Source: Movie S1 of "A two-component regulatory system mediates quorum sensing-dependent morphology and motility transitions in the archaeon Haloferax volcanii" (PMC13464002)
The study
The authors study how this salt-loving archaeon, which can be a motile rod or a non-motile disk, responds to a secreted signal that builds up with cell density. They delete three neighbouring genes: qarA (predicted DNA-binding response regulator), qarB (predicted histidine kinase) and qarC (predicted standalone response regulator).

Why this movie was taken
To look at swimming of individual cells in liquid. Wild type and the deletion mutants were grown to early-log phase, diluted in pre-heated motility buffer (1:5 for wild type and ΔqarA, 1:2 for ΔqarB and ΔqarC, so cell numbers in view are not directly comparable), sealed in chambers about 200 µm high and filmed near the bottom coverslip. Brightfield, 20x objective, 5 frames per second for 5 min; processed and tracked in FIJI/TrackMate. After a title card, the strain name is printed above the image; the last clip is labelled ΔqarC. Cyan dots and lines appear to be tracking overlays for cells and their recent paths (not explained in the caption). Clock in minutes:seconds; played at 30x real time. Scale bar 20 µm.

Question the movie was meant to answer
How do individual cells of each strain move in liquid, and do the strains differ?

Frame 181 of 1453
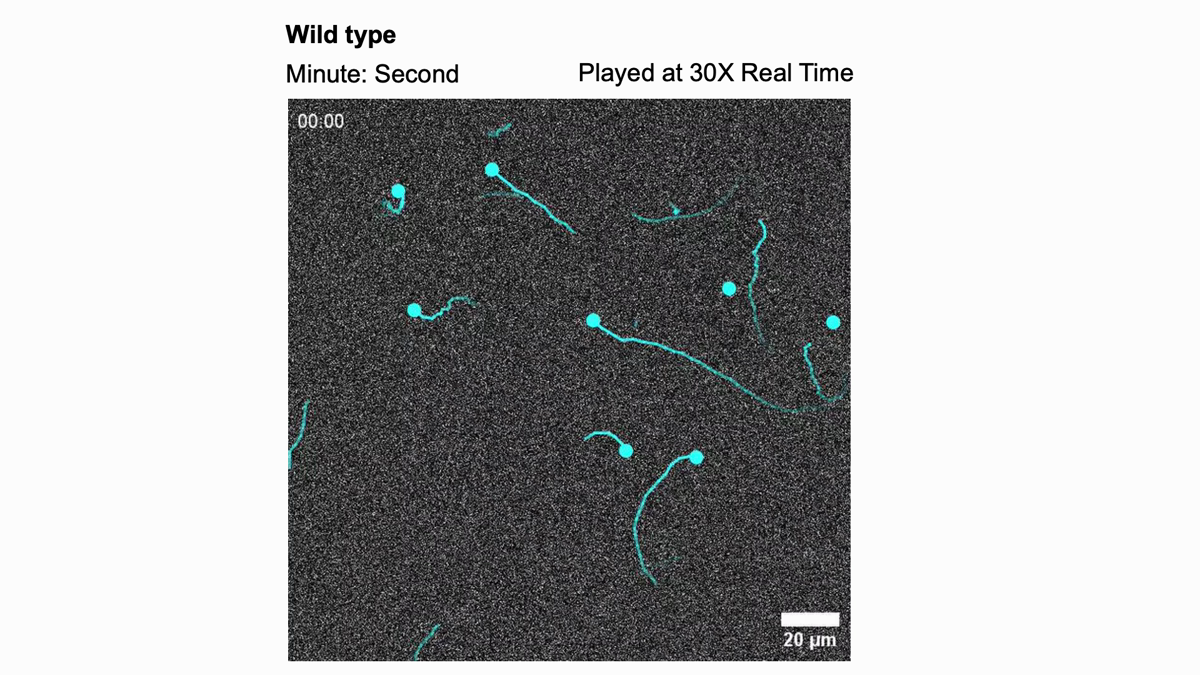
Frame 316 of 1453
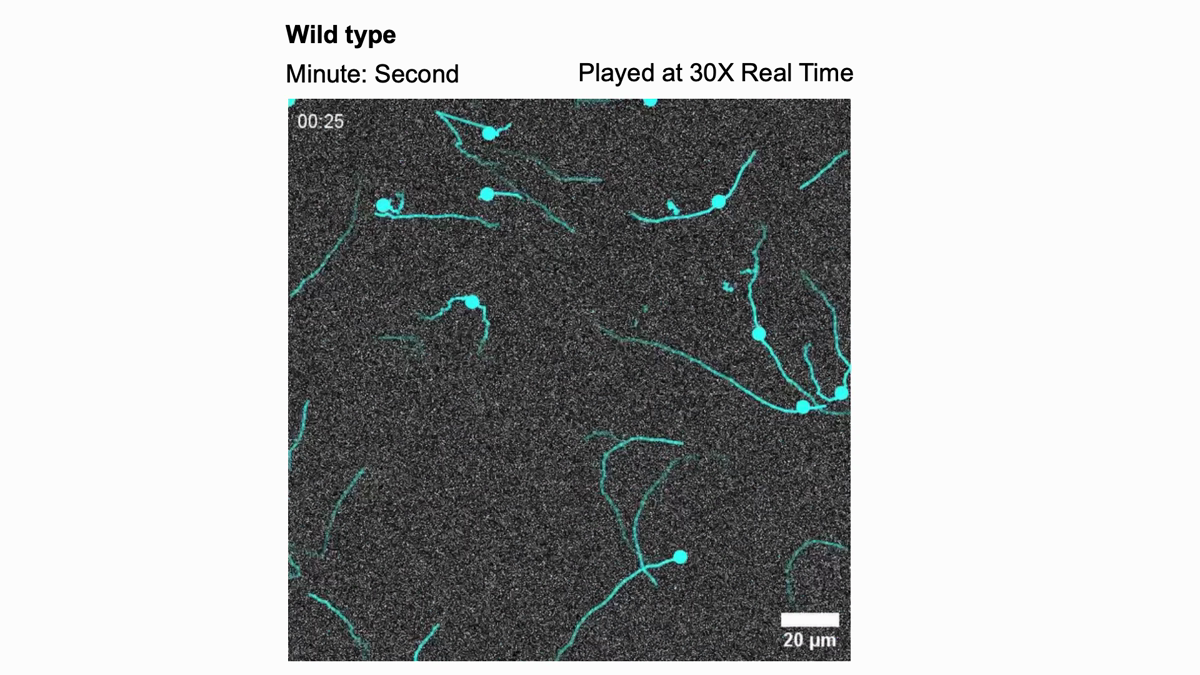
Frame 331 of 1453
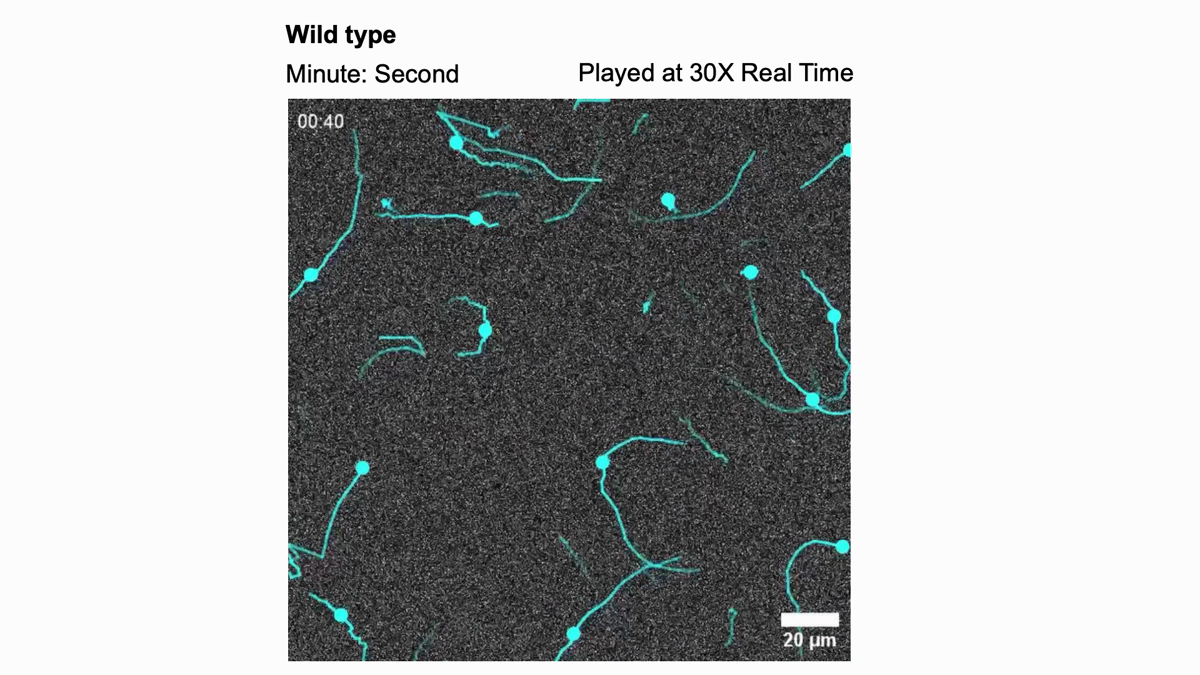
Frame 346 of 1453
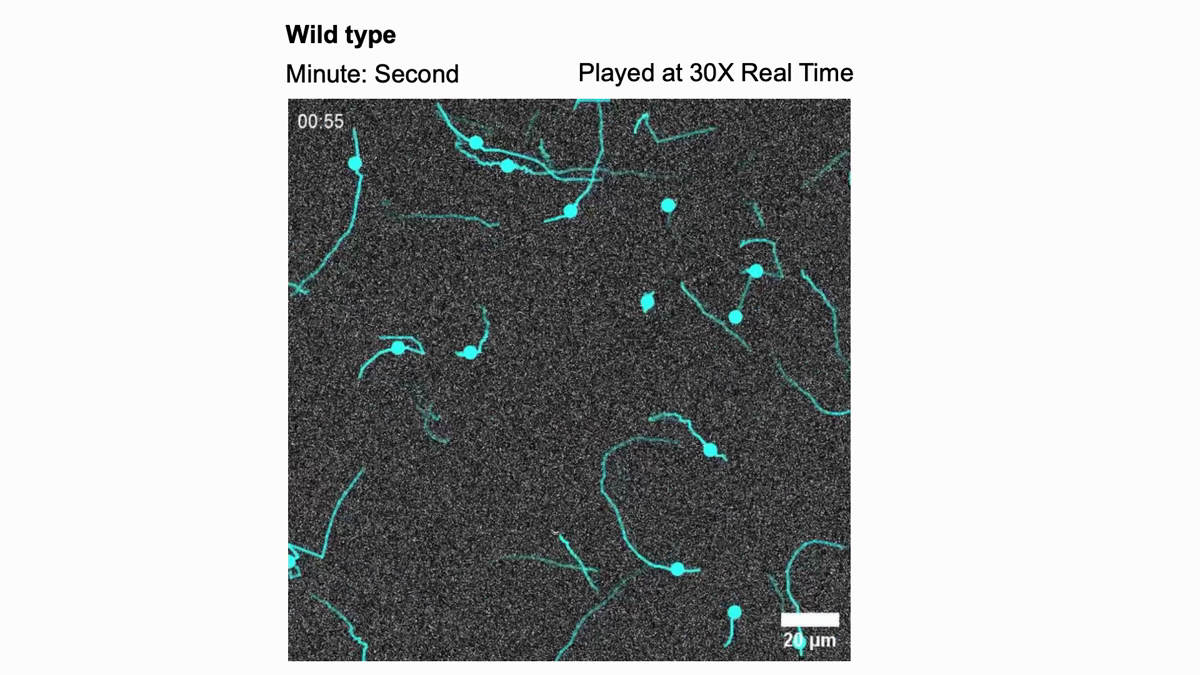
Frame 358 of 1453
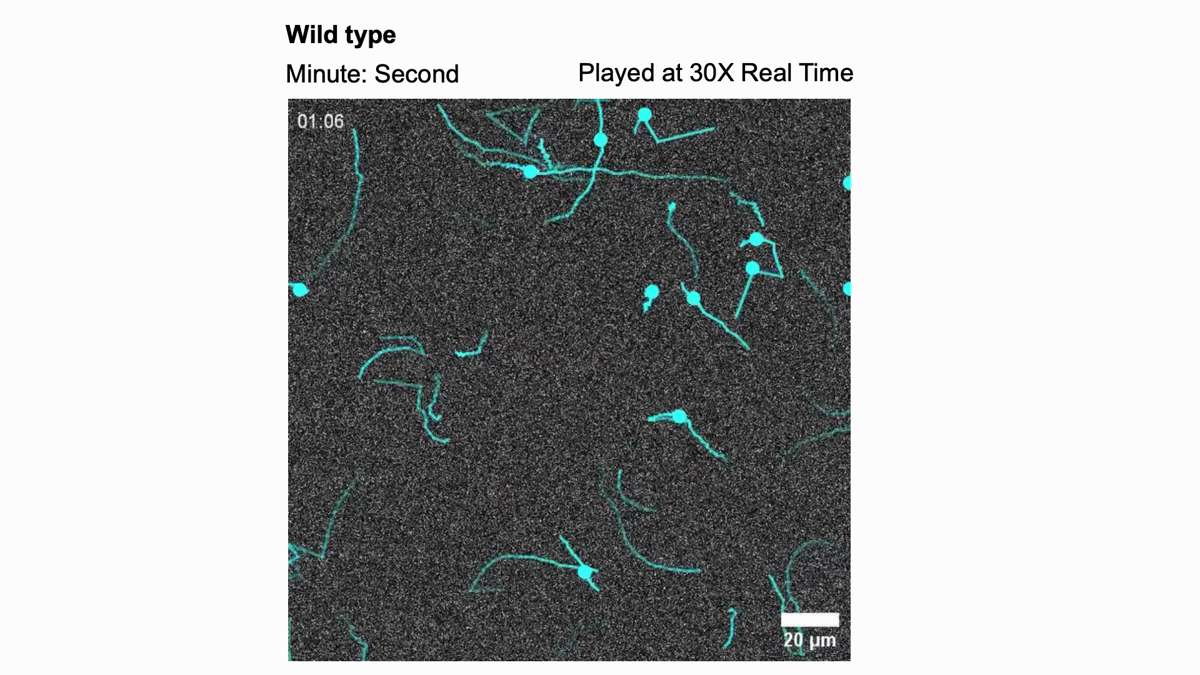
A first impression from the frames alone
Swimming needs the predicted kinase QarB and standalone regulator QarC but not the DNA-binding regulator QarA. Seen: wild-type and ΔqarA cells make persistent runs in mixed directions, commonly 2-3 µm/s, whereas followed ΔqarB and ΔqarC cells only wander. Inference: the two regulators are not interchangeable outputs of one linear kinase-to-DNA-binding-regulator relay. Either QarC carries the pro-motility output, or losing QarB or QarC leaves QarA in an inhibitory state. The movie cannot separate missing archaella, stalled motors or early disk formation.

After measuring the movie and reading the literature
Two of three neighbouring genes needed for swimming
In this salt-loving archaeon, cells lacking the regulator QarA swim much like normal cells, while none of the 43 tracked paths of cells lacking its partners QarB or QarC was a swim, which is what the source paper itself reports and explains.

What the movie cannot test comes first: it shows whether cells swim, not why. It has one field per strain, only 9 ΔqarB tracks, and no view of archaella or cell shape.

Within those limits the observation holds. Haloferax volcanii swims as a rod. After cutting out the frozen clip ends I re-tracked the marked cells: 20 of 31 wild-type and 15 of 21 ΔqarA tracks average above 1 µm/s, against 0 of 9 for ΔqarB and 0 of 34 for ΔqarC. Swimmers keep their heading from step to step (mean cosine 0.60 and 0.55); mutant cells do not (0.07 and -0.03), as expected of diffusion. A check without track linking agrees. These zeros still permit motile fractions up to 28% and 8%, so they fit the roughly 5% in the paper. "Non-motile" therefore means nearly so. A few large mutant steps occur (1 of 165 and 12 of 780); the ΔqarC overlay lines I viewed look like tracker jumps. Wild type and ΔqarA were not distinguishable, in too small a sample to prove them equal.

The first reader offered two mechanisms: QarC carries its own pro-motility output, or losing QarB or QarC leaves QarA inhibitory. The paper favours the second. All six sequenced motile suppressors, three from each mutant, carry qarA mutations; two tested strains spread like wild type or slightly more, and ΔqarBC does not spread. Complementation with qarB or qarC works and their phosphosite mutants fail. ΔqarC has almost no arlA1 transcript and about four times the qarA transcript, while ΔqarA raises arlA1. The mutants are still rods, though short, at the filmed stage.

Three points limit this. Suppressor alleles stand in for clean double deletions, and both tested alleles are in multiples of three bases. The suppressors were scored on plates. And QarA seems to need its phosphosite, although it brakes swimming when its predicted kinase is absent; this is unresolved and the authors say biochemistry is required.

The result is the title of the paper's Figure 4, and the brake model is its Figure 9. QarA's link to hypermotility dates from 2020. Nothing new remains from this movie, so I score it low.

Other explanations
1. QarC (or QarB) is a pro-motility output independent of QarA. For: 0 of 34 ΔqarC tracks swim. Against: a qarA-mutated ΔqarC strain spreads at 1.13 of wild type, a qarA-mutated ΔqarB strain at 1.22. Not closed, because the alleles are spontaneous and possibly gain-of-function. About 8%.
2. The mutants were already non-motile disks. For: they convert earlier in growth. Against: early-log means are rods. Shape cannot be seen in this movie. About 3% as main cause.
3. Polar effect or second-site mutation. Against: single-gene complementation, with empty vector giving none. About 1%.
4. Tracker, focus, drift or sticking artefact. Against: same measurement finds runs in two strains; linking-free check, two gates and step cosine agree; mutant dots diffuse rather than sit still; chambers were passivated; soft agar agrees. For: mutants were diluted less and filmed in separate fields. About 2%.
5. Archaella present but motors stalled (a sub-question of how the brake acts). Unlikely in ΔqarC (arlA1 nearly undetectable); untested in ΔqarB in what I read.

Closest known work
Nearest: PMC13464002 (source; opened): same strains, same movie experiment, same conclusion, larger numbers. Nothing is left as new.
PMC7824242 (opened, matched passages): HVO_1357 (QarA) mutations give hypermotility, and HVO_1356/1358 are described as an extended two-component system with it; those passages give no qarB or qarC deletion.
PMC12240190 (opened, matched passages): QarB protein is less abundant in conditioned medium; no qar deletion there.
PMC13286277 (opened by word search, no match for QarA or HVO_1356/1357; abstract): a different regulator, CsmR, whose deletion abolishes motility.

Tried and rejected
Artefact of linking or display: rejected with a linking-free check, two gates, step-direction cosine and drift estimate. Rare ΔqarC swimmers: three isolated steps of 1.25-1.39 µm/s and long straight overlay segments, which in the views look like tracker jumps between fixed clusters; a rare true move is not excluded, and the paper counts about 5% as motile. First tracking included frozen frames and lowered the speeds; redone. Taking the slow wild-type and ΔqarA tracks as an in-movie non-motile control failed: they are still directed (exponents 1.62, 1.41), so they are not a clean control. Wild type v ΔqarA difference: none detected (p=0.76), but the sample is too small to show equality.

